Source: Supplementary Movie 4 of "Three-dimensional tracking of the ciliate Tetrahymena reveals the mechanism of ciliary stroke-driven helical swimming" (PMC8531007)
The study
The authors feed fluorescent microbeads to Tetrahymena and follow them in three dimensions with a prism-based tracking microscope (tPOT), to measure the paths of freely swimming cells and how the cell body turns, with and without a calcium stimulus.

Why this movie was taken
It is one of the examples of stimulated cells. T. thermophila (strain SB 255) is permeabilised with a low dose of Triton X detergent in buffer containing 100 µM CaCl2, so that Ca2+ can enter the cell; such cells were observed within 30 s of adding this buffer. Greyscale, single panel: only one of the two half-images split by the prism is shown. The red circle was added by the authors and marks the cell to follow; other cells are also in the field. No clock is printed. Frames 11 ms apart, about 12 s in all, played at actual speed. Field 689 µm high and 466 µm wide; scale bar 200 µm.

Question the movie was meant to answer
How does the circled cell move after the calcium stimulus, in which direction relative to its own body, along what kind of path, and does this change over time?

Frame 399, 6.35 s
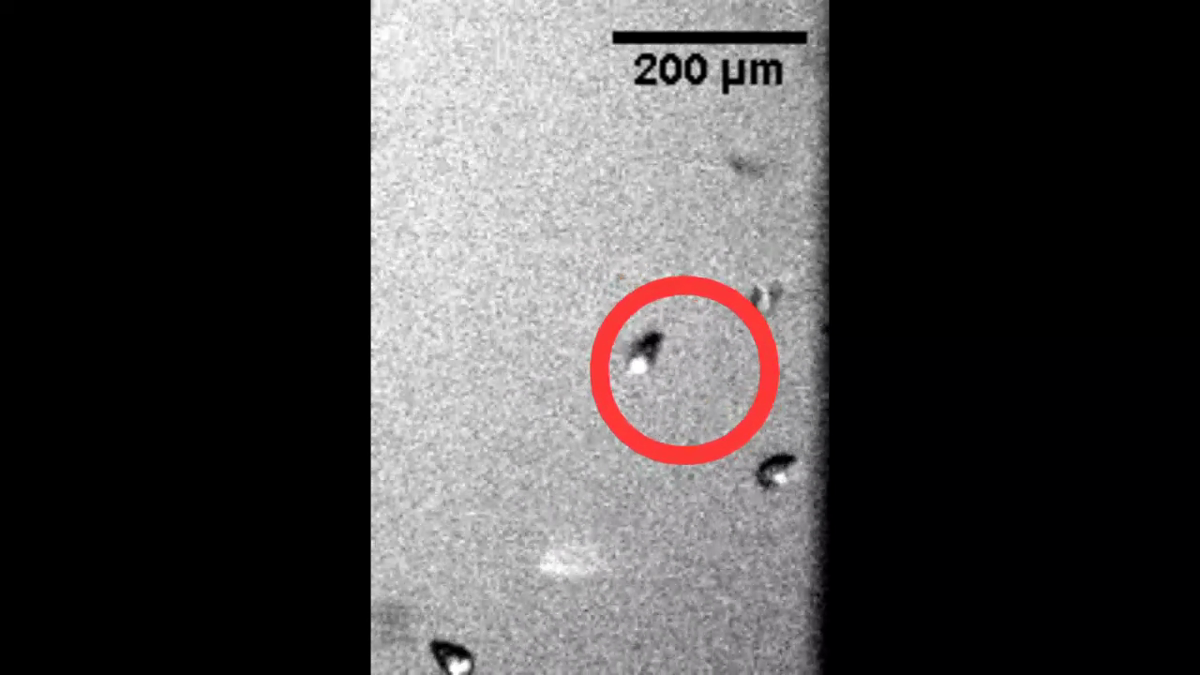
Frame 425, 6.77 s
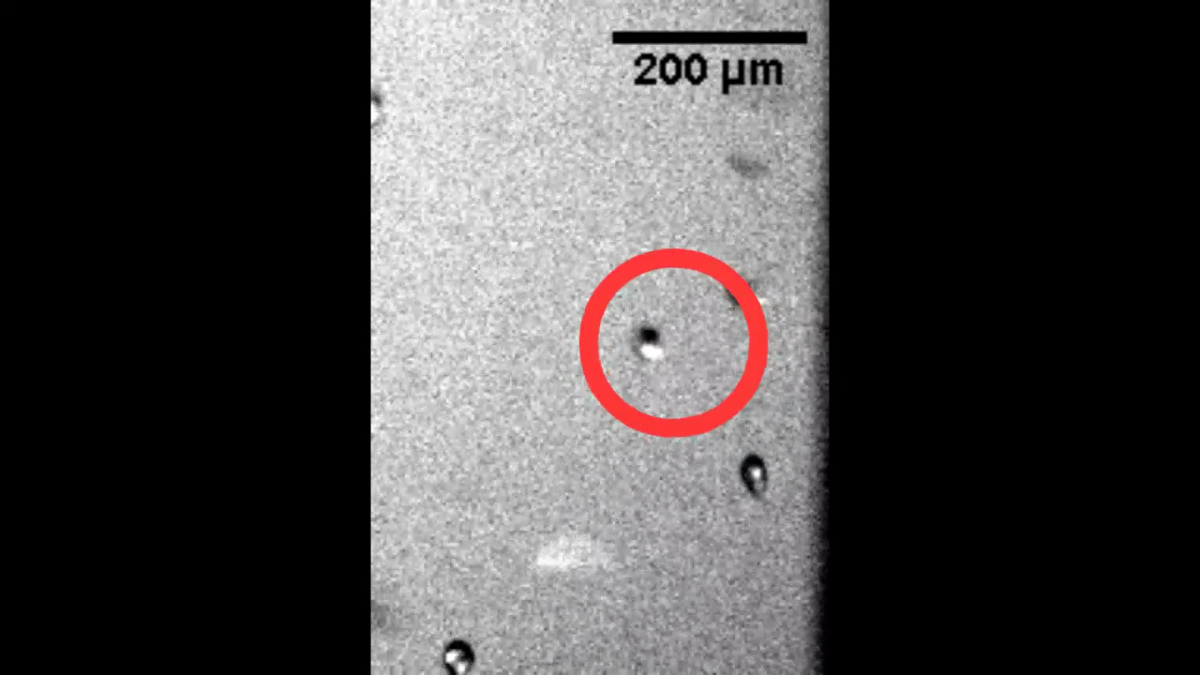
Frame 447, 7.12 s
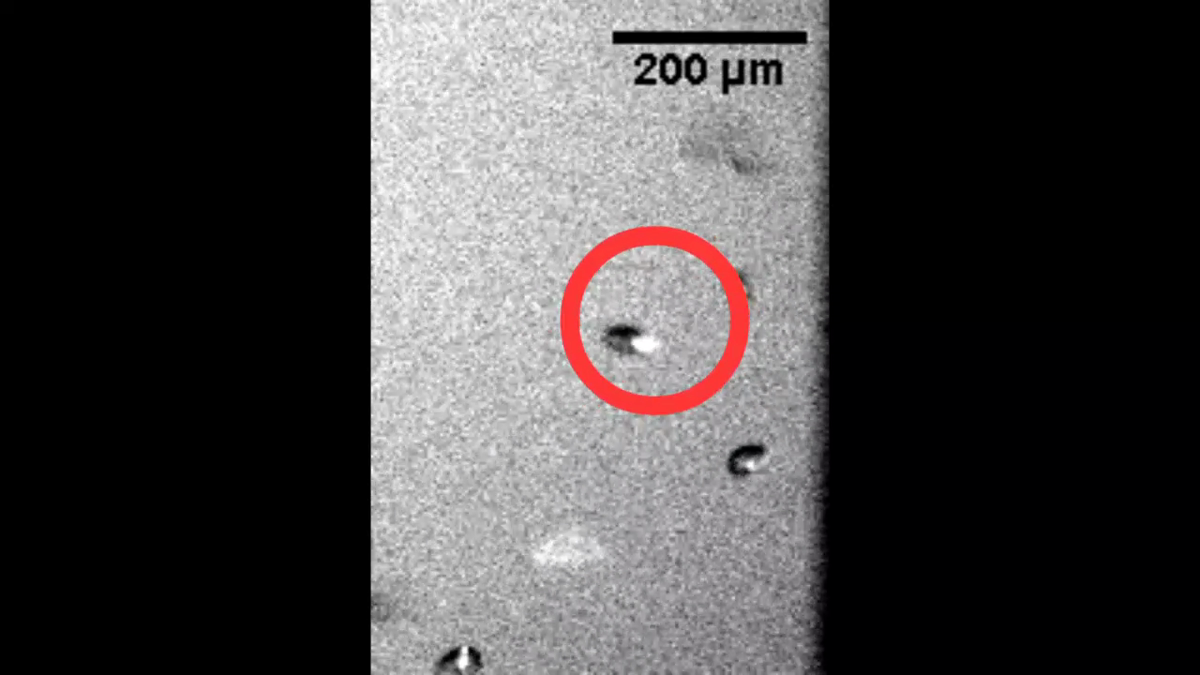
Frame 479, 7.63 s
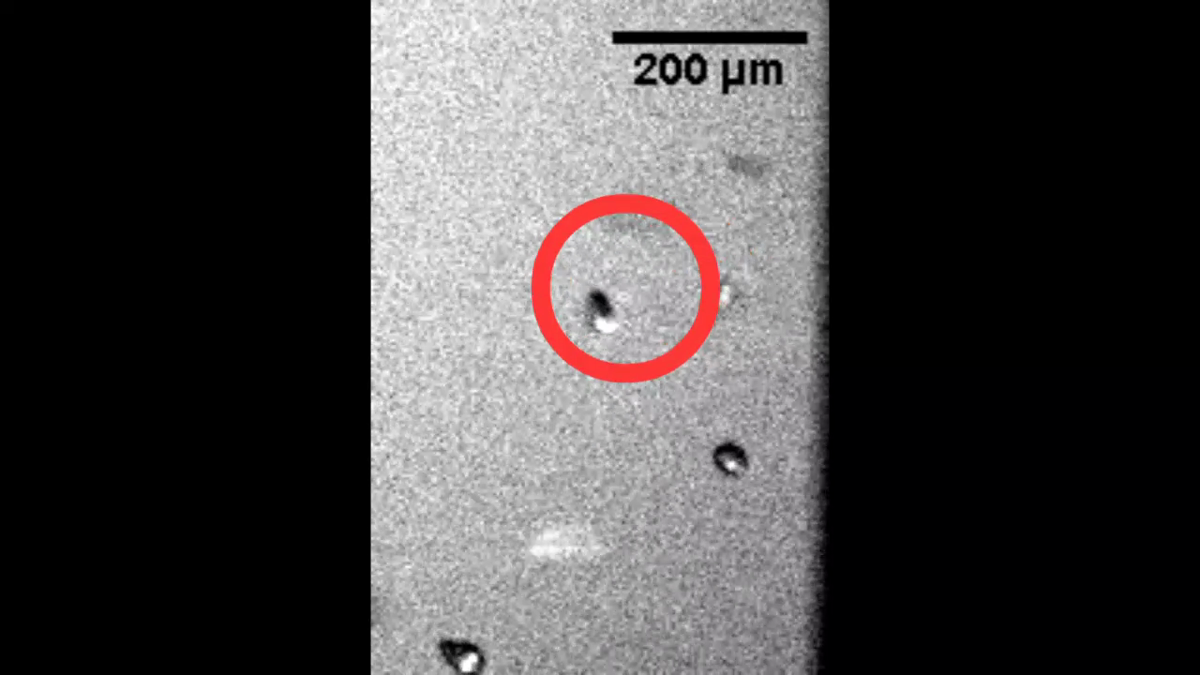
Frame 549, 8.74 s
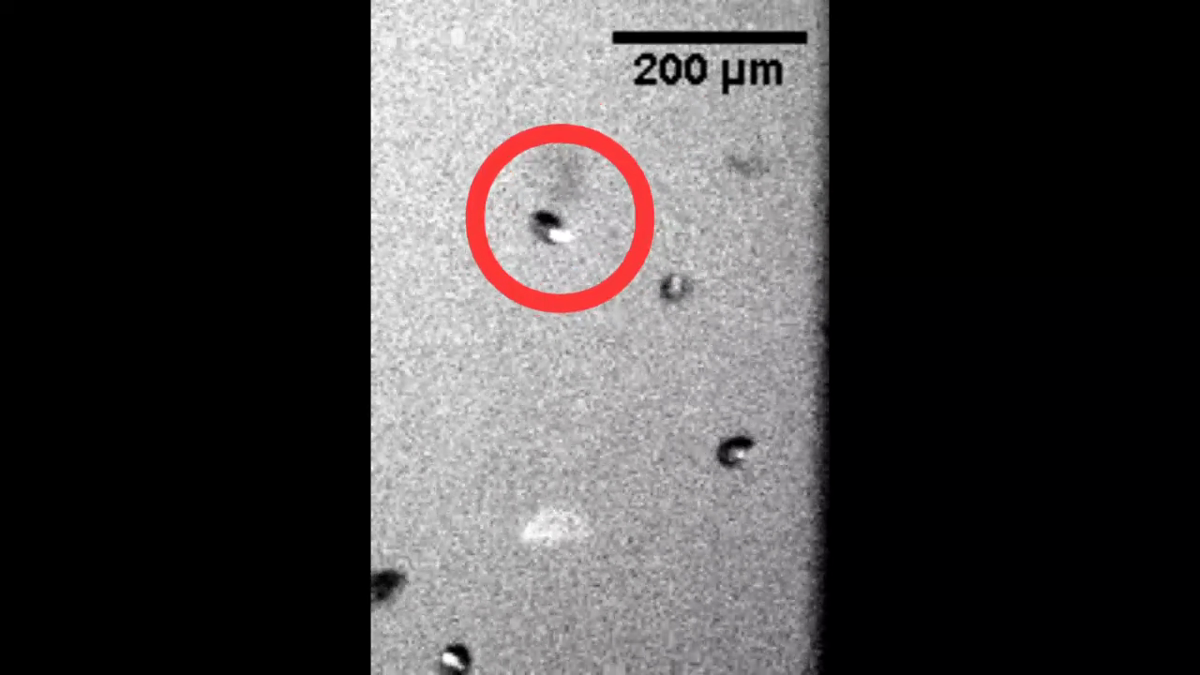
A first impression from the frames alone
A second cell seems to make the same switch about 4 s later, and its taper shows direction more clearly. The notes treat the gyrating lower neighbour and the fast far-side runner separately, but the sampled positions join into one track. From about 5.5 to 8.2 s this cell creeps away from the wall at roughly 40 µm/s. It repeats similar poses about every 0.75 s, and in its long views (6.77, 6.85, 7.53 s) the broad end points up and the taper points down or away from its creep. At about 8.2 to 9.3 s the creep stops and turns back. It then runs tapered end first (10.50, 10.63 s) in open loops roughly 80 µm across, about one loop in 1.8 s, at over 100 µm/s. Matching poses (7.12, 7.88, 8.74 s) suggest its turns lengthen slightly before the switch, as in the circled cell. This would be independent evidence that slow, broad-end-first gyration precedes tapered-end-first swimming, and that cells in one bath switch seconds apart. It could reflect a per-cell threshold in Ca2+ handling or detergent entry; that part is inference.

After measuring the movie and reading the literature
A second calcium-stimulated cell reverses, still gyrating
In the same calcium bath, one neighbouring Tetrahymena first creeps blunt end first while gyrating, and about 3.8 s after the circled cell it begins to travel narrow end first, with its gyration slowing but keeping the same sense on screen.

When calcium enters Tetrahymena, its cilia reverse and the cell swims blunt end first until it adapts. The first reader proposed that an unmarked neighbour does this too, about four seconds after the circled cell.

Two limits come first. Only one half-image is published, so true handedness cannot be measured. And nothing here tests why cells switch at different times.

The observation holds, for one neighbour. It can be followed through every kept frame from 5.4 to 12 s without a jump. Until about 8 s it drifts up and left at 25-47 µm/s while its narrow end points the other way. Its drift, measured between equal poses, then fades to nearly zero and reverses, although the mean direction of the narrow end barely changes. The narrow end leads in 6 of 35 readable frames before 8 s, 11 of 11 just after, and 26 of 27 after 9 s; near its standstill at 8.7-9.0 s it leads in only 1 of 3. Speed rises to about 120 µm/s in loops about 80 µm wide. The same tracking puts the circled cell's reversal near 4.3 s. The 'wall' appears to be the border of the half-image.

The extra finding is the manner of the switch. The neighbour's gyration period lengthens from 0.70 to 0.83 s before it and beyond 1 s after. Yet its poses come in the same order until 10.2 s; reversed frames flip this test. After that the order is undecided. Order is also kept in the circled cell, but only for about 0.6 s after its switch, and in Movie 5's circled cell, in 25 of 27 windows. The last is a good check, because the authors' 3D description of that cell, right-handed backward and left-handed forward, implies unchanged rolling. So 3 of 3 cells tested agree, though one is the authors' known switcher. By inference, the neighbour passes through the paper's left-handed forward state; whether it then recovers or alternates, as in Movie 5, the record is too short to say.

The paper already reports backward swimming, adaptation over about 5-30 s, switching and this intermediate state, and Fig. 2a shows loops widening. It does not follow this neighbour or plot gyration against time. In permeabilised Paramecium, cilia reverse at minimum beat frequency, so slowing at reversal is expected. This is a confirmed but ordinary further case. The useful next test is the second half-image, to read handedness before and after each switch.

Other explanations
1) Two cells swapped at the edge: excluded by the continuous track. <0.02.
2) The body turned round, without reversal relative to the body: against, taper direction is unchanged while drift flips. 0.04.
3) Projection only (depth motion mimics reversal): in-plane drift passes through zero and flips with the same poses; cannot be fully tested without the second half-image. 0.05.
4) Wall or collision trigger: reversal lies roughly 90 px inside the field edge and no collision is seen; an unseen coverslip cannot be excluded. 0.07.
5) A repeated forward/backward alternator, as in Movie 5, and not lasting recovery: the record ends at 12 s. A cell left the same edge at about 4.4 s, moving at roughly 120 µm/s by eye, and one appeared there at about 4.9-5.1 s; identity unknown. For: Movie 5's cell shows the same kept order and a similar lengthening of period (about 0.6 s backward to 1.1 s forward). 0.4; changes the label 'recovery', not the switch.
6) Rolling reversed at the switch itself (direct right-handed recovery): against, order kept to 10.2 s, with a control that flips. 0.12. A later rolling reversal, after 10.4 s, remains open.

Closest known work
PMC8531007 (source, opened) is nearest: same preparation, same backward-to-forward behaviour, range of adaptation times, and left-handed forward as an intermediate state. Left as new: only this unmarked cell, its switch time relative to the circled cell, and the measured lengthening of gyration through the switch. PMC8208649 (opened, passages): cites permeabilised Paramecium (Nakaoka et al. 1984) in which 'cilia reverse at the minimum beating frequency'; same idea of slowing at reversal, but ciliary beat, not body gyration, and another genus. PMC9946239 (opened, passages): Paramecium spins about its axis throughout backward-turn-forward and spirals to the left both ways; same persistence of spin, but a brief action potential, and its model has spin speeding up during the turn, the opposite of the slowing here. PMC3657412 (opened, passages): repellent-treated Tetrahymena show avoidance for 1-5 s (occasionally 10-15 min), then forward swimming; scored by population. PMC12517402 (opened, passages): ciliary tip motion in immobilised Tetrahymena, nothing on backward swimming in those passages. PMC5832702: search result only.

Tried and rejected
Blob skewness gave no stable polarity; end widths replaced it. One script crashed. After 10.4 s (neighbour) and 5.4 s (circled) the templates favour neither order; a post-switch template for the circled cell gave mixed signs (-0.036 to +0.042 before 7 s). Contrary value checked: automatic polarity for the circled cell at 10-12 s read bead end leading in 69% of frames, as if it went backward again; the frames show the narrow end leading and the bead trailing, except for a brief turn near 11.1-11.4 s, so I treat it as a polarity failure. Movie 5 automatic polarity is noisy: narrow end leads in 0/5 readable frames at 6.5-7.5 s and 28/32 at 7.5-12 s, but mixed earlier and 1/8 at 12-13 s, so its earlier changes rest on the authors' annotation; the track starts poorly before about 1 s. Six literature searches gave nothing closer.

